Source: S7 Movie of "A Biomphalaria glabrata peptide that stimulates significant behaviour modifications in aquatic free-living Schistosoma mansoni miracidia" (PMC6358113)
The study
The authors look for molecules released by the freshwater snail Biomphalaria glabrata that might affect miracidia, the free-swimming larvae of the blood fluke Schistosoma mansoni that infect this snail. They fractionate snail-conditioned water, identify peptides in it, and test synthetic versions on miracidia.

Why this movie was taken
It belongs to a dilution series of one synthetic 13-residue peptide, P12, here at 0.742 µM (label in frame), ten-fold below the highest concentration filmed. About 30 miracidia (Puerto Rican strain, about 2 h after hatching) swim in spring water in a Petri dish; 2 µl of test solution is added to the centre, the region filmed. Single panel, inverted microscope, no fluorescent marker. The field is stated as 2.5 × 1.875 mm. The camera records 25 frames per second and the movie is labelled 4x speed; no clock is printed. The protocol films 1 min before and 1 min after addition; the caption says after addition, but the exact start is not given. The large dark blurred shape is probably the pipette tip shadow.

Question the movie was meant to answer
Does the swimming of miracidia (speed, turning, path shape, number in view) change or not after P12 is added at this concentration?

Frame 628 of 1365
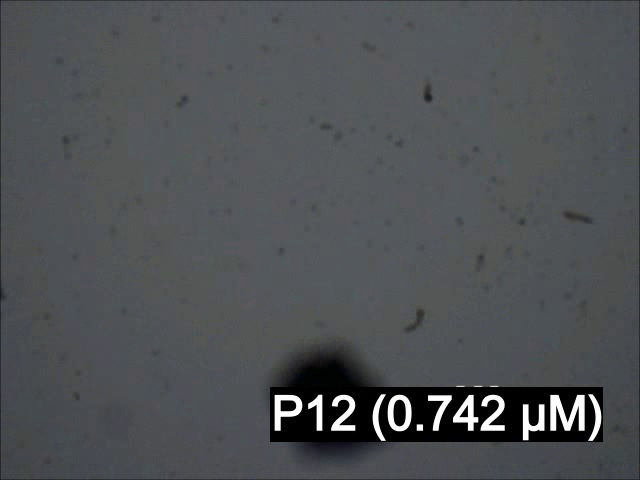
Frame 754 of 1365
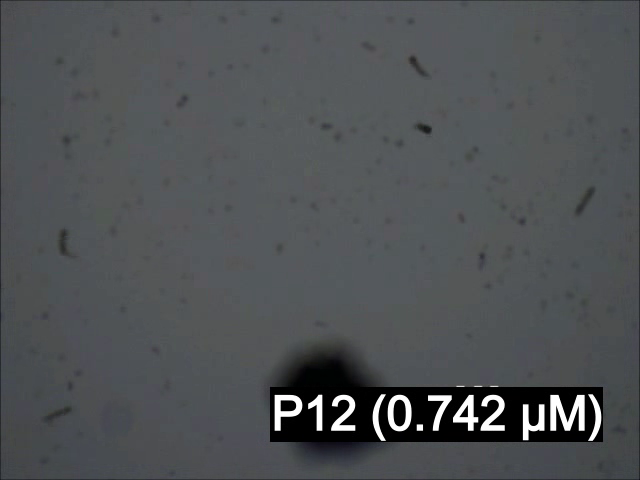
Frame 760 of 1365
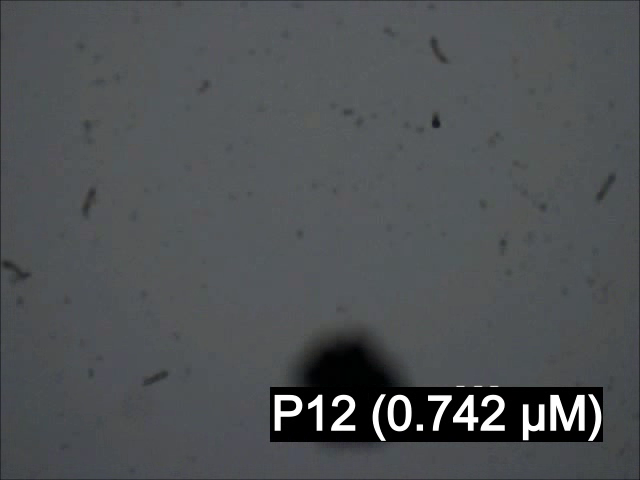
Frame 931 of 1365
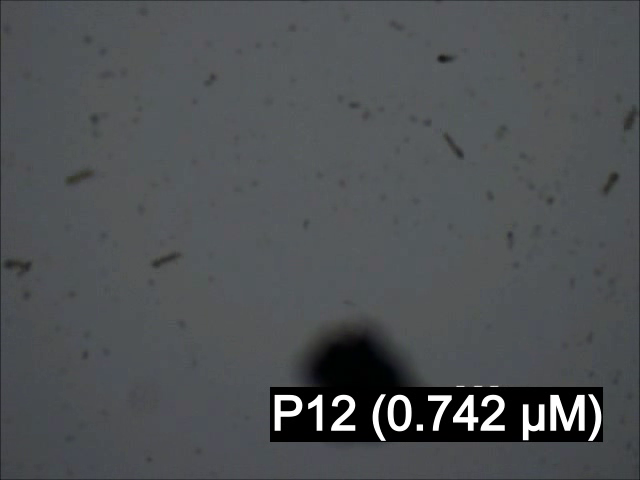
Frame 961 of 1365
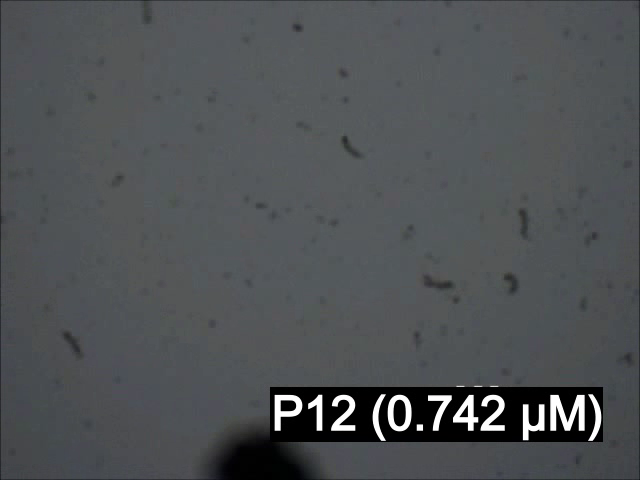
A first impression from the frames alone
Miracidia hold on by one end and use the body as a swinging, tipping lever. Several miracidia keep one end within about 10-25 µm while the rest of the body swings through large angles, in one case a full circle over roughly 85 frames. Some shorten to a dark dot about as wide as a larva and lengthen again, as if standing on the fixed end. Cilia and muscles therefore still work while travel has stopped, so this is neither paralysis nor plain slowing. From established knowledge, miracidia press the anterior papilla on a snail before entry. That they are probing the dish here is inference. If so, a dissolved peptide might release the contact phase of host finding without a host, beyond the slowing and turning the background asks about. Sticking by secretions or debris is the main rival.

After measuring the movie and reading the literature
Parasite larvae held at one end
After a snail peptide was added, five tracked blood-fluke larvae stayed fixed near one end while their bodies swung; in the two whose direction of travel could be followed, the fixed end was the trailing (tail) end, which speaks against their pressing their heads on the dish, though whether the peptide caused this is untested.

First, what is missing. Nothing here shows that P12 causes the holding: no water or scrambled-peptide movie was supplied, frames 1-120 are nearly empty, and the snail-water movies show too few larvae.

A miracidium swims with its anterior papilla forward and presses that end on a snail before entering (established knowledge). The first reader saw larvae fixed at one end and inferred probing of the dish. The fixed end is real. In the larvae that can be oriented, it is the wrong end for probing.

Five tracked larvae hold one end to 8-18 µm rms over 60 frames while the other moves 45-93 µm. Two of the five could be oriented by travel, and in both the trailing end stayed. The left larva is clearest. It swims in along its axis, stops, and sweeps 536° at constant length; its leading end has a median radius of 101 µm and its trailing end 21 µm. The pivot lies near the trailing end and creeps by up to 48 µm, so the hold is loose. The lower larva of the upper pair swims up, its rear stays, and its front swings and shortens to a dark dot. It later leaves, apparently free end first, though it overlaps its neighbour then. The other three are not oriented by travel; a broader, darker free half in the upper and right larvae is only a weak hint.

I read this as hindered swimming: larvae stuck or snagged near the tail while the body still works. The reader was right that this is neither paralysis nor simple slowing. Release of anterior contact behaviour is not supported. The mechanism is untested: no particle is visible at the left pivot, and only a faint common speck lies near the other. Cilia are not resolved.

The detector found none at ten times the concentration, which goes against a dose effect. It also missed visible holds in this movie, so that zero is weak, and the lowest-dose movie is barely testable. Held, contracting larvae are visible in raw mucus.

The source paper already reports extension, contraction and rotation in mucus, and stationary contraction or small rotation 30 minutes after P12. The figures and table opened give trajectories and group means. The 30-minute movies were not opened. The paper names the anterior point as pivot; two of two orientable larvae here turn near the rear. Five searches found no such report. That detail is the small new point.

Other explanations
(a) Anterior papilla pressed on the dish as a host-contact act (about 10%). Against: the leading end swings in 2 of 2 oriented larvae. For: the paper says mucus-treated larvae rotate from their anterior point; 3 of 5 larvae here are not oriented by travel.

(b) Active or secretory posterior holding, as an early step towards transformation, set off by P12 (about 12%). For: the paper reports contraction, extension and small rotation 30 min after P12; held, contracting larvae are visible in S1. Against: none detected in S6 at ten times the dose with about 12 moving objects per frame, though the detector misses some holds.

(c) Free tight circling without a hold (about 6%, left larva only). For: the pivot creeps up to 48 µm and the trailing end still travels 319 µm. Against: motion is largely across the body axis; the other four larvae hold to 8-14 µm rms.

(d) Ageing or damaged larvae independent of dish, debris or P12 (about 7%). Frames 1-120 have 0.32 moving objects per frame, so there is no baseline to test it.

Stage drift and splicing are excluded within each window by fixed debris.

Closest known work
PMC6358113 (source, opened) is the nearest. Same: contraction, extension and rotation in place after mucus, and at 30 min after P12. Left as new: in 2 of 2 orientable larvae the fixed end is the trailing one, not the anterior point it names, and this occurs in the S7 movie.

PMC12704881 (only passages opened): P12 and miracidia swimming; responses to gradients, and uniform P12 can block host recognition. Nothing on holding in the passages returned; the rest was not read, so it could contain it.

PMC9589101 (passages opened): attractant proteomics; nothing on fixed ends in those passages.

PMC12648805 (one passage opened): Fasciola miracidia attach to snail tissue with the apical papilla; different species and surface.

PMC9114394 and PMC6744689: search openings only.

Five searches of titles and abstracts returned no description of posterior holding in miracidia. Older, closed-access behaviour papers cannot be excluded.

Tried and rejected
Automatic tracking of the upper larva from 631 jumped to its neighbour at 637; montages were used to assign identities, and the later part of that track was used for the lower larva. Its 606° sweep in a check is not used, because end identity is lost while it is a dot. Snagging on visible debris was tested and not shown. S3/S4 as negative controls were rejected: few larvae are in view, and the S3 object count (5.59 per frame) is largely drifting debris. S8 zeros were rejected as evidence of absence because the windows are too short. A single-frame ratio for the right larva in the second window (n=1) is not used. Seconds were not used. One script failed and was replaced by a check.

